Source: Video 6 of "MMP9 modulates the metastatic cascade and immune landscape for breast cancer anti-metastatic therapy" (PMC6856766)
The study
The authors inject labelled mouse breast tumour cells (VO-PyMT) into the bloodstream of mice to mimic circulating tumour cells, follow them in the lungs, and test SDS3, an antibody that blocks the activated forms of the enzymes MMP2 and MMP9. The hosts are MMTV-PyMT mice, which develop mammary tumours of their own.

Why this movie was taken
It is the SDS3-treated half of a pair; the other movie shows lung given a control antibody (IgG1-HyLite 555). The lung was removed and imaged alive by confocal microscopy 24 h after treatment. Green: GFP-expressing VO-PyMT tumour cells. Red: SDS3 tagged with HyLite 555. Blue and white signals are also visible, but the caption does not say what they are; in other lung movies of the paper white is dextran and anti-Gr1 antibody. Single panel. The printed clock runs from 0 to about 1 h 17 min over 53 frames, about 1.5 min apart if evenly spaced. Scale bar 100 µm.

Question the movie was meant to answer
What do the green tumour cells in the lung do over time when SDS3 has been given?

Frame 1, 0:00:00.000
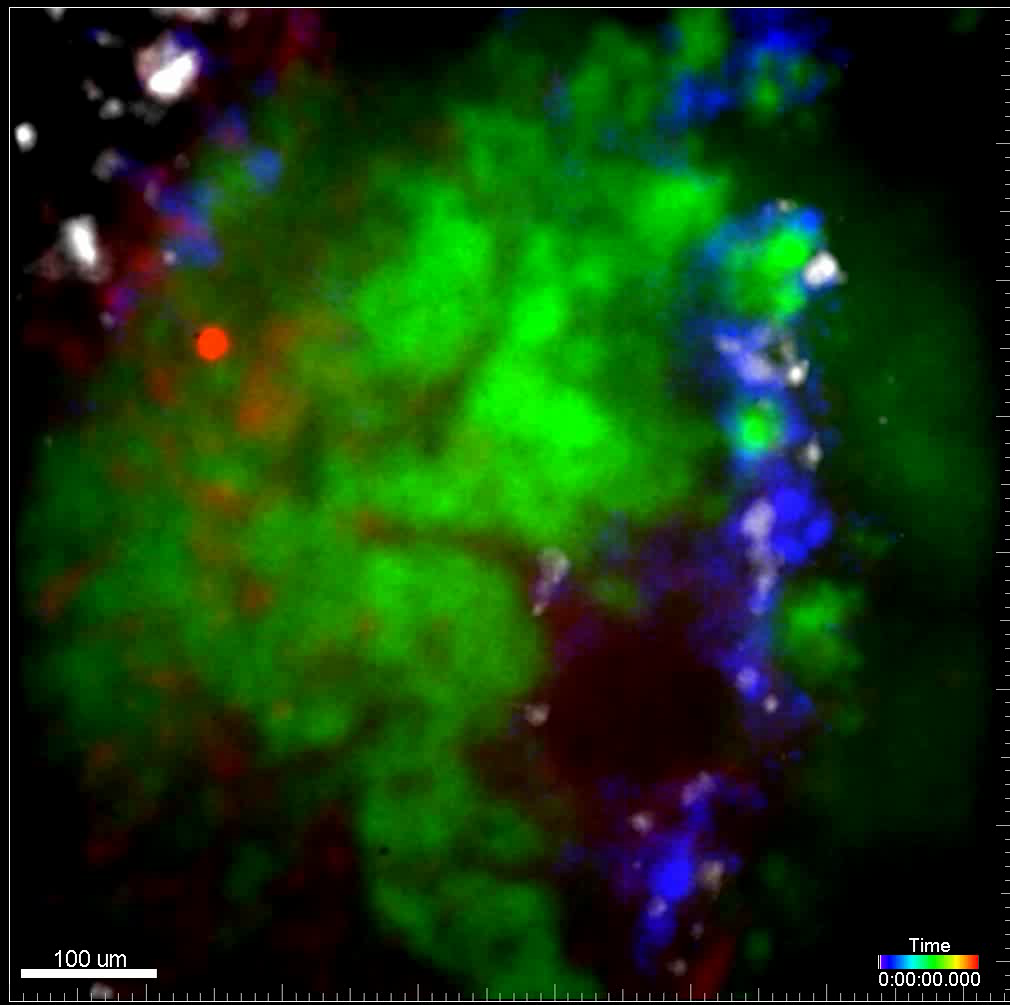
VO-PyMT tumour cells carried in the blood lodge in the lung's fine capillaries, and those that survive can leave the vessels and grow among the air sacs. In other work, tumour and host cells, including myeloid cells, release MMP2 and MMP9 as inactive precursors. Once activated, these enzymes cut basement-membrane collagen and gelatin and can free matrix-bound growth factors, easing invasion. SDS3 blocks only the activated forms, so the movie asks how tumour cells behave with that activity inhibited.

At the start, the tumour cells already form an established, lobed colony: GFP spans several hundred micrometres, with darker clefts that may be vessels or stroma. Smaller GFP-positive clusters sit beyond its flank, some wrapped by a band of another signal. That band is probably host tissue: companion movies use ACTB-ECFP hosts, whose ECFP marks stroma, but this host is not stated to carry it. Bright bodies along this border and in a far corner could be Gr1-positive myeloid cells or dextran taken up by phagocytes. SDS3 is brightest as patches on the side of the colony away from the band, with a weaker haze around a GFP-poor round region and the lower band. Uneven access, leakage or uneven active enzyme could cause this; the perfectly round, uniform spot is probably a tracking marker. The round region may be an airway or vessel. Whether any cell is moving cannot yet be judged.

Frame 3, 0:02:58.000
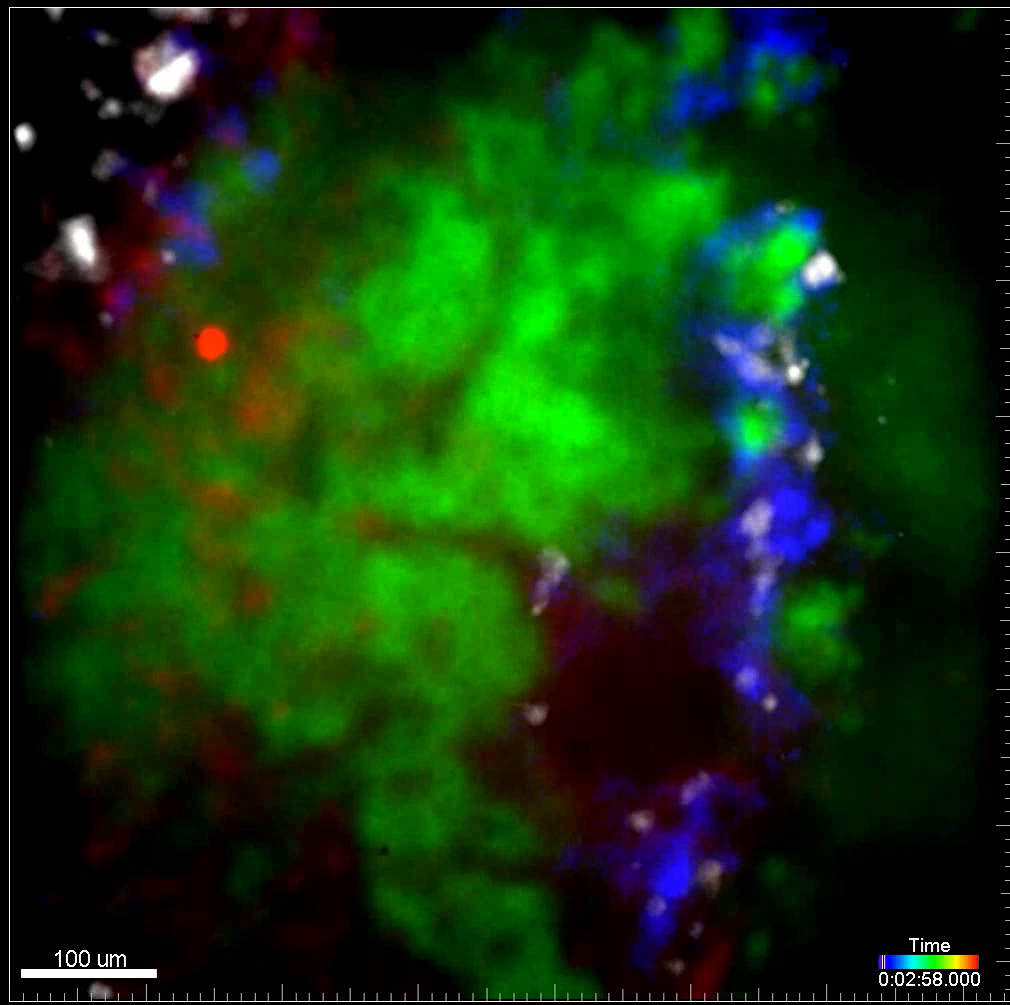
The tumour colony holds its place and shape over these three minutes: its GFP-positive lobes, the clefts between them and the small clusters along the flank all stay where they were. This is too short to credit SDS3. Tumour cells in other tissues often crawl at well under a micrometre to about a micrometre per minute, so even motile ones would have moved only a few micrometres, which is hard to see in so dense a mass.

The bright bodies along the border are more informative. Neutrophils crawling freely at several micrometres per minute, as reported elsewhere, would have shifted visibly, yet these stay put, with at most a slight change in outline in one group. If they are Gr1-positive cells, they are probably adherent or arrested; dextran held by resident phagocytes would fit equally well. The SDS3 patches also persist. Because this lung has been removed and has no normal blood flow, that cannot separate bound antibody from antibody standing in vessels or tissue.

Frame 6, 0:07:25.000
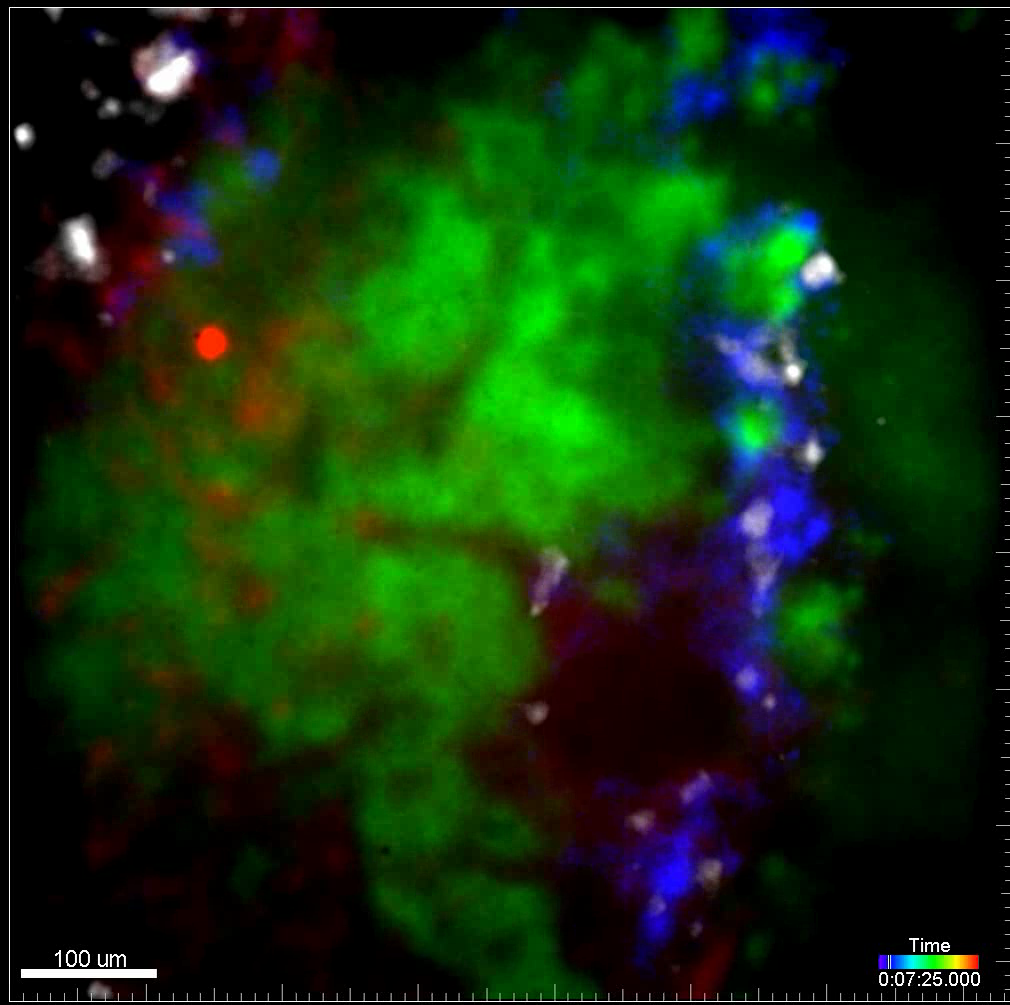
The tumour cells still hold their positions: over a further four and a half minutes the colony keeps its lobes and clefts, and the small GFP-positive clusters along its flank neither spread nor separate. Those clusters are the better test, because their edges are distinct. A cluster migrating at about a micrometre per minute would by now have moved some seven micrometres since the start, and none shows such a shift. Slower crawling, or cells exchanging places inside the dense colony, would still escape notice. Without the control lung, this stillness cannot be assigned to SDS3.

The bright bodies also remain anchored; the elongated one at the end of a cleft changes outline slightly without travelling, which could be an adherent cell flexing or a small focus shift. The SDS3 patches persist.

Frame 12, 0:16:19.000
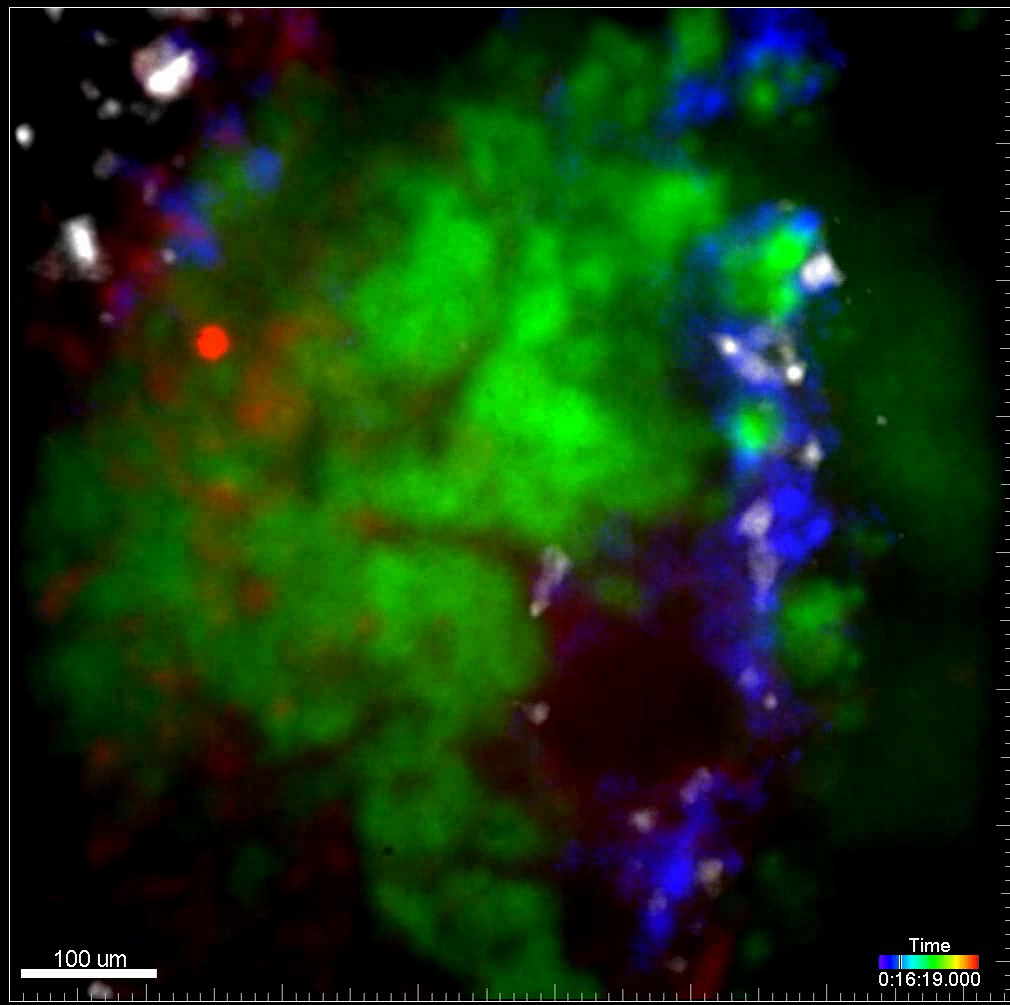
The tumour cells stay in place after sixteen minutes. The small flank clusters keep their positions and outlines to within a few micrometres, so sustained crawling at even half a micrometre per minute, about eight micrometres since the start, now looks unlikely for them. Inside the dense colony, cells could still shuffle unseen. Cohesion between tumour cells, confinement by matrix, SDS3 or the lung's removal from the body could each explain this.

The host-side signal along the border is a little livelier. A compact bright spot, roughly the size of one cell, appears abruptly at the end of an elongated body between two tumour clusters. No approach is visible, so a cell may have risen into focus or rounded up there; it is seen only at this last time point, so it may not persist. A neighbouring bright body changes outline without leaving its place, and one farther along the band fades, which could reflect small movements in depth. The SDS3 patches stay put.

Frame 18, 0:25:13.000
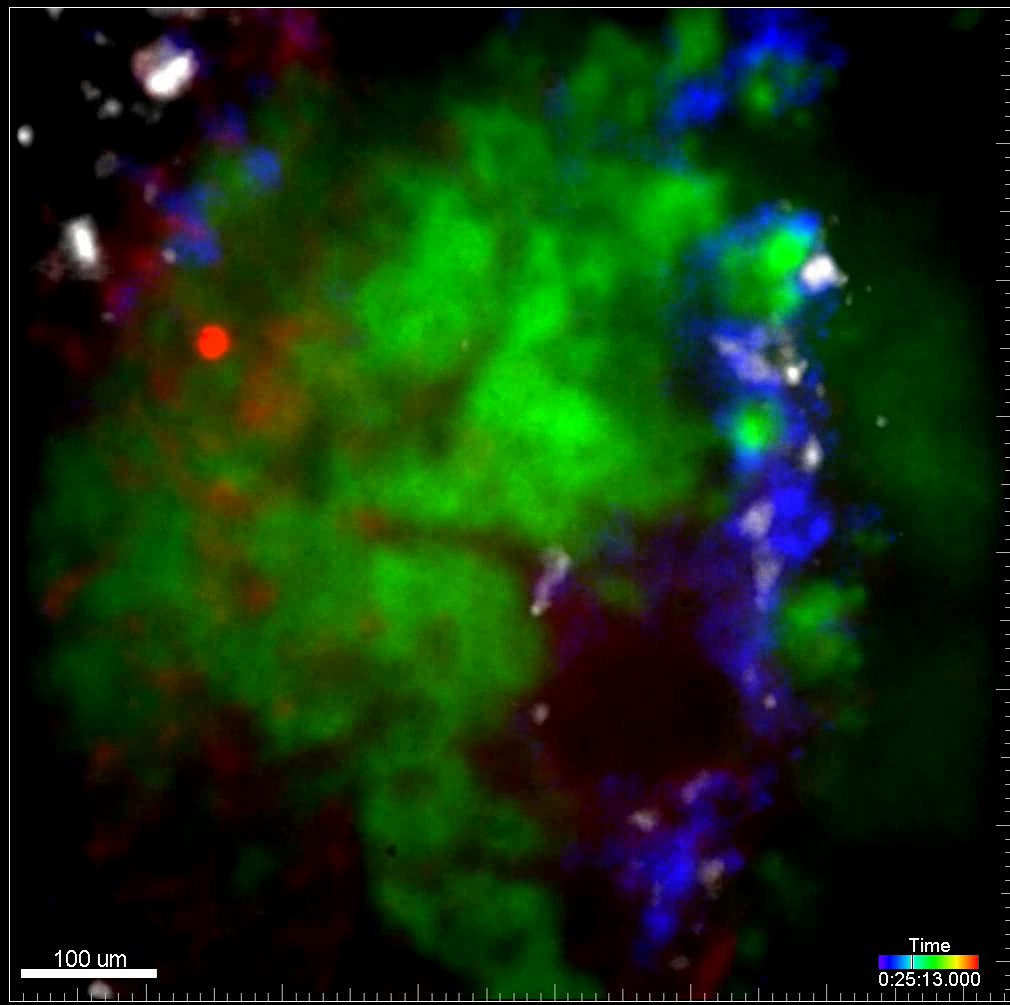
The tumour cells remain anchored through twenty-five minutes: the small clusters along the flank keep their places to within a few micrometres, so sustained outward crawling at even about 0.3 micrometres per minute, some seven micrometres in all, is now unlikely for them. The cells also keep most of their GFP, which dying cells with broken membranes would tend to lose, so widespread lysis is probably not why they are still. That does not show they are healthy enough to migrate, and SDS3 cannot be credited without the control lung.

The compact bright spot noted at 16 minutes is gone by the next time point, while the elongated body beside it stays. Lasting rounding-up of a resident cell is therefore unlikely; a brief passage through the focal plane or an imaging flicker fits better. Other host bodies change in opposite ways without travelling: one just outside a small GFP-positive cluster becomes brighter and larger, while a broader one farther down the band dims a little.

Host signal also begins to appear just outside the lower flank cluster, as bright bodies in the far corner slowly shrink. Tissue tilting slightly in depth would explain gains on one side with losses on the other better than cells dying or crawling would. The SDS3 patches persist.

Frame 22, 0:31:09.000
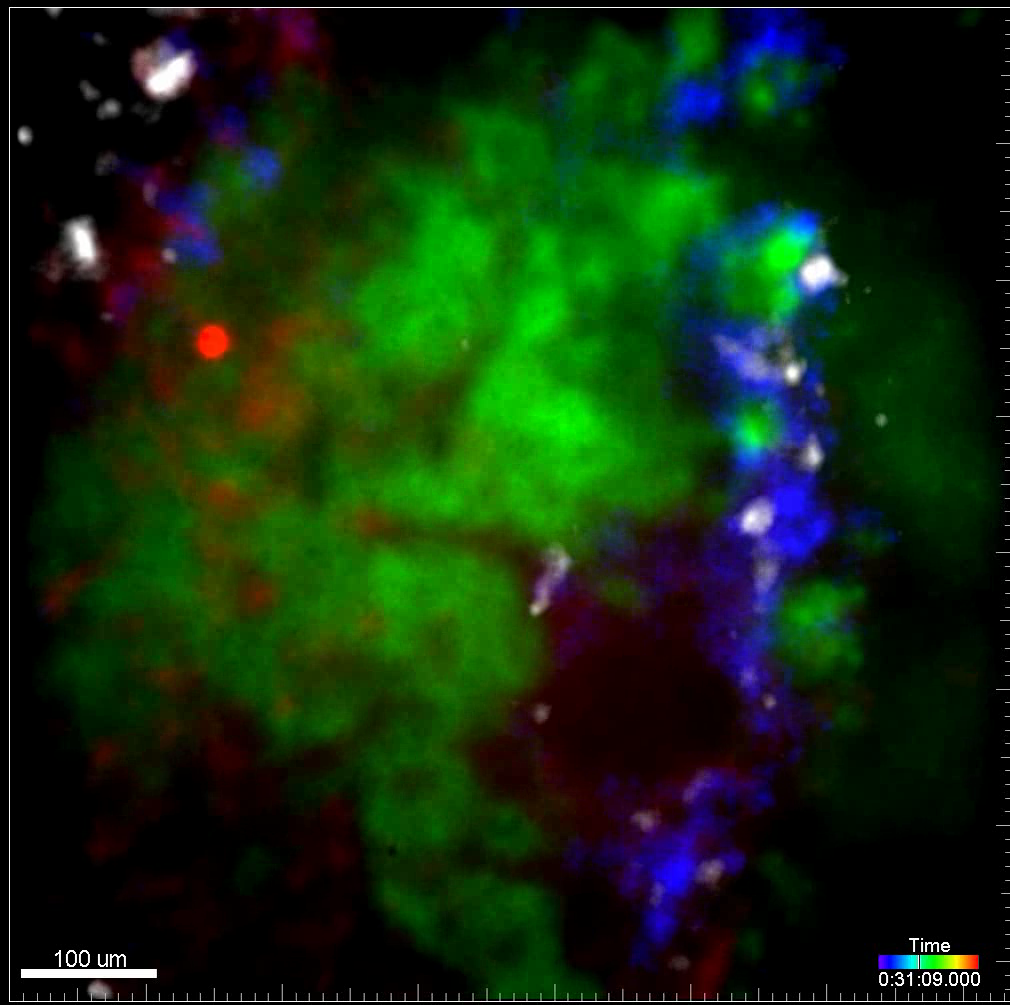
The clearest change is on the host side, where one bright body in the band along the colony's border brightens in place. Over the last three to four minutes its signal climbs steadily, while its slanted oval outline, about 22-24 by 17-18 µm, barely changes and the fainter elongated body just below it dims a little. Because most neighbouring bright bodies hold their brightness, whole-field flicker is unlikely. Without a change in outline there is no sign that a cell is pulling in extensions; a body rising slightly into the focal plane fits better. At over 20 µm long it is large for a single neutrophil, so a macrophage holding dextran or a small group of Gr1-positive cells is possible.

The tumour cells stay anchored beside it. The lower flank cluster's outer border lies only a few micrometres farther out than at the start, and nothing separates from it, so the host body's change has no visible effect on the tumour cells so far. The SDS3 patches also persist.

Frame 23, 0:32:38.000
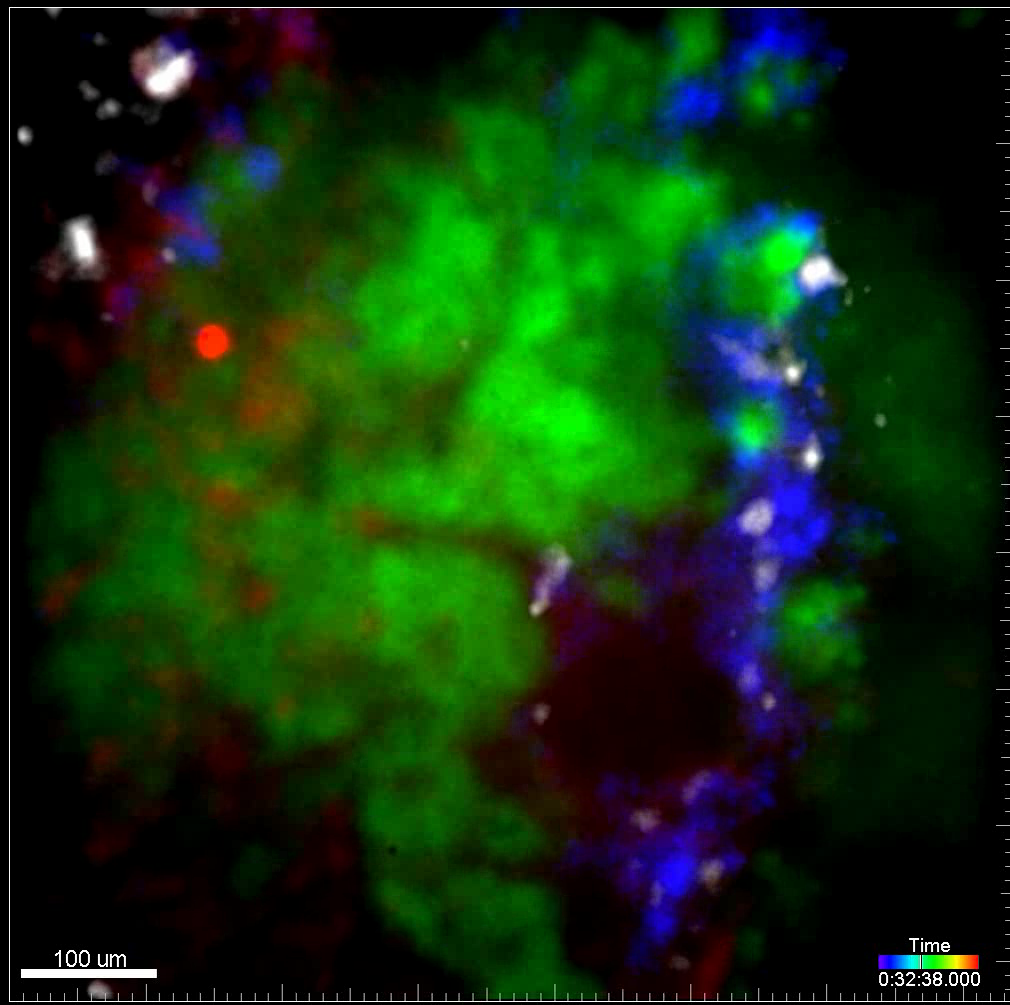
The host body in the border band that had brightened over the previous minutes dims again within a minute and a half, without moving or breaking up. Its outline stays at least as broad, so the loss is of brightness: an attached cell shifting slightly in depth, or a small local focus change, is the simplest reading. The fainter body just below it partly recovers, while one farther up the band, just outside a small GFP-positive cluster, brightens and sharpens. Such opposite changes in near neighbours argue against uniform flicker, but slight tissue tilt or settling could produce them as easily as independent cell movements.

The tumour cells show no matching response: the flank clusters and the colony's lobes and clefts keep their places, and the SDS3 patches persist. An interval this short adds little to the case for tumour-cell stillness.

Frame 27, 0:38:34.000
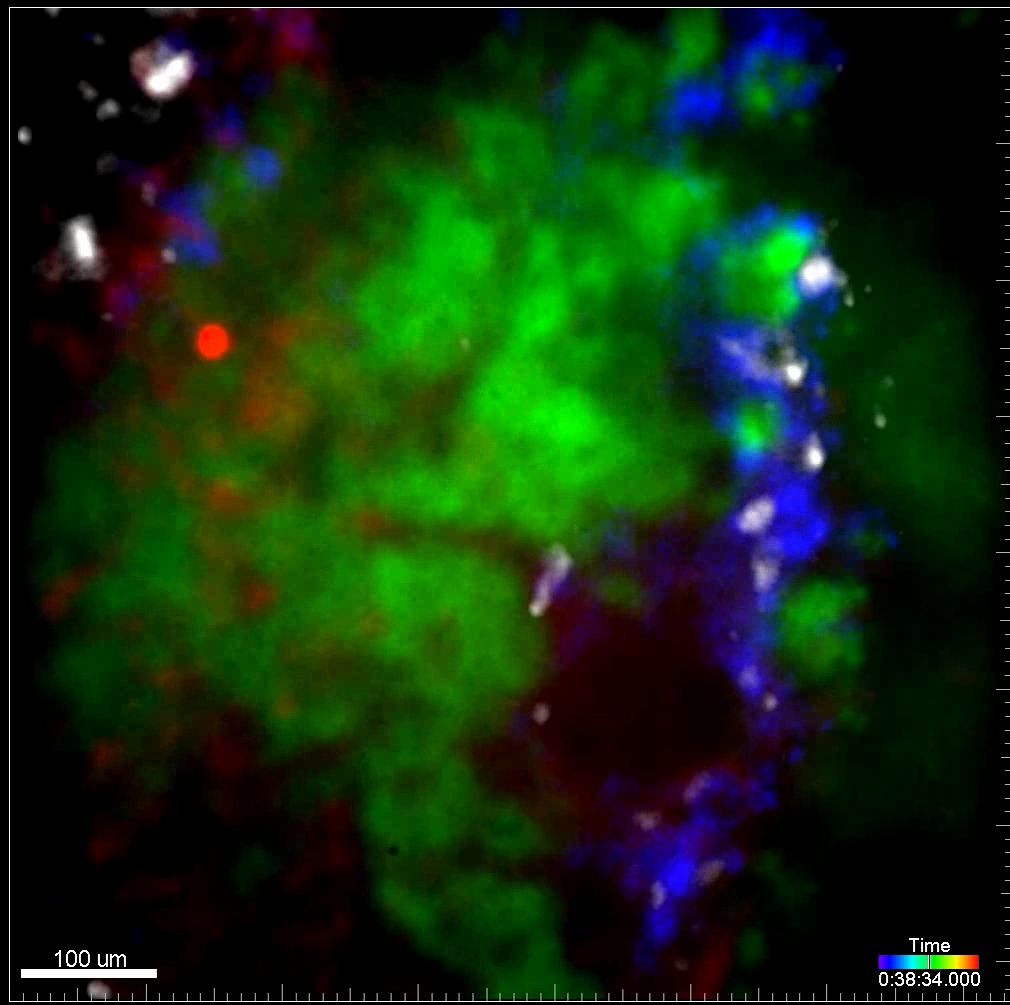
The tissue along the colony's flank is slowly deforming by now. The upper flank cluster and the bright host body attached to it have moved together by about 3-4 µm since the start, toward the colony, while the lower flank cluster's outer border lies some 4-5 µm farther out and its GFP-positive outline looks larger. Host signal has been filling in outside that lower cluster and along the lower rim of the round region over the same half hour. A cluster spreading outward is possible, but the host signal's matching gain makes flank tissue turning or rising into the focal plane more likely. Steady outward crawling at 0.2 µm per minute, nearly 8 µm in all, still looks unlikely for either cluster.

The host body in the border band that brightened and dimmed earlier changes little over these six minutes: already a slanted oval, it becomes slightly longer and narrower, about 27 by 16 µm. The elongated body at the end of the cleft brightens a little without travelling. Flexing of attached cells and small shifts in depth both fit. SDS3 stays in the same patches.

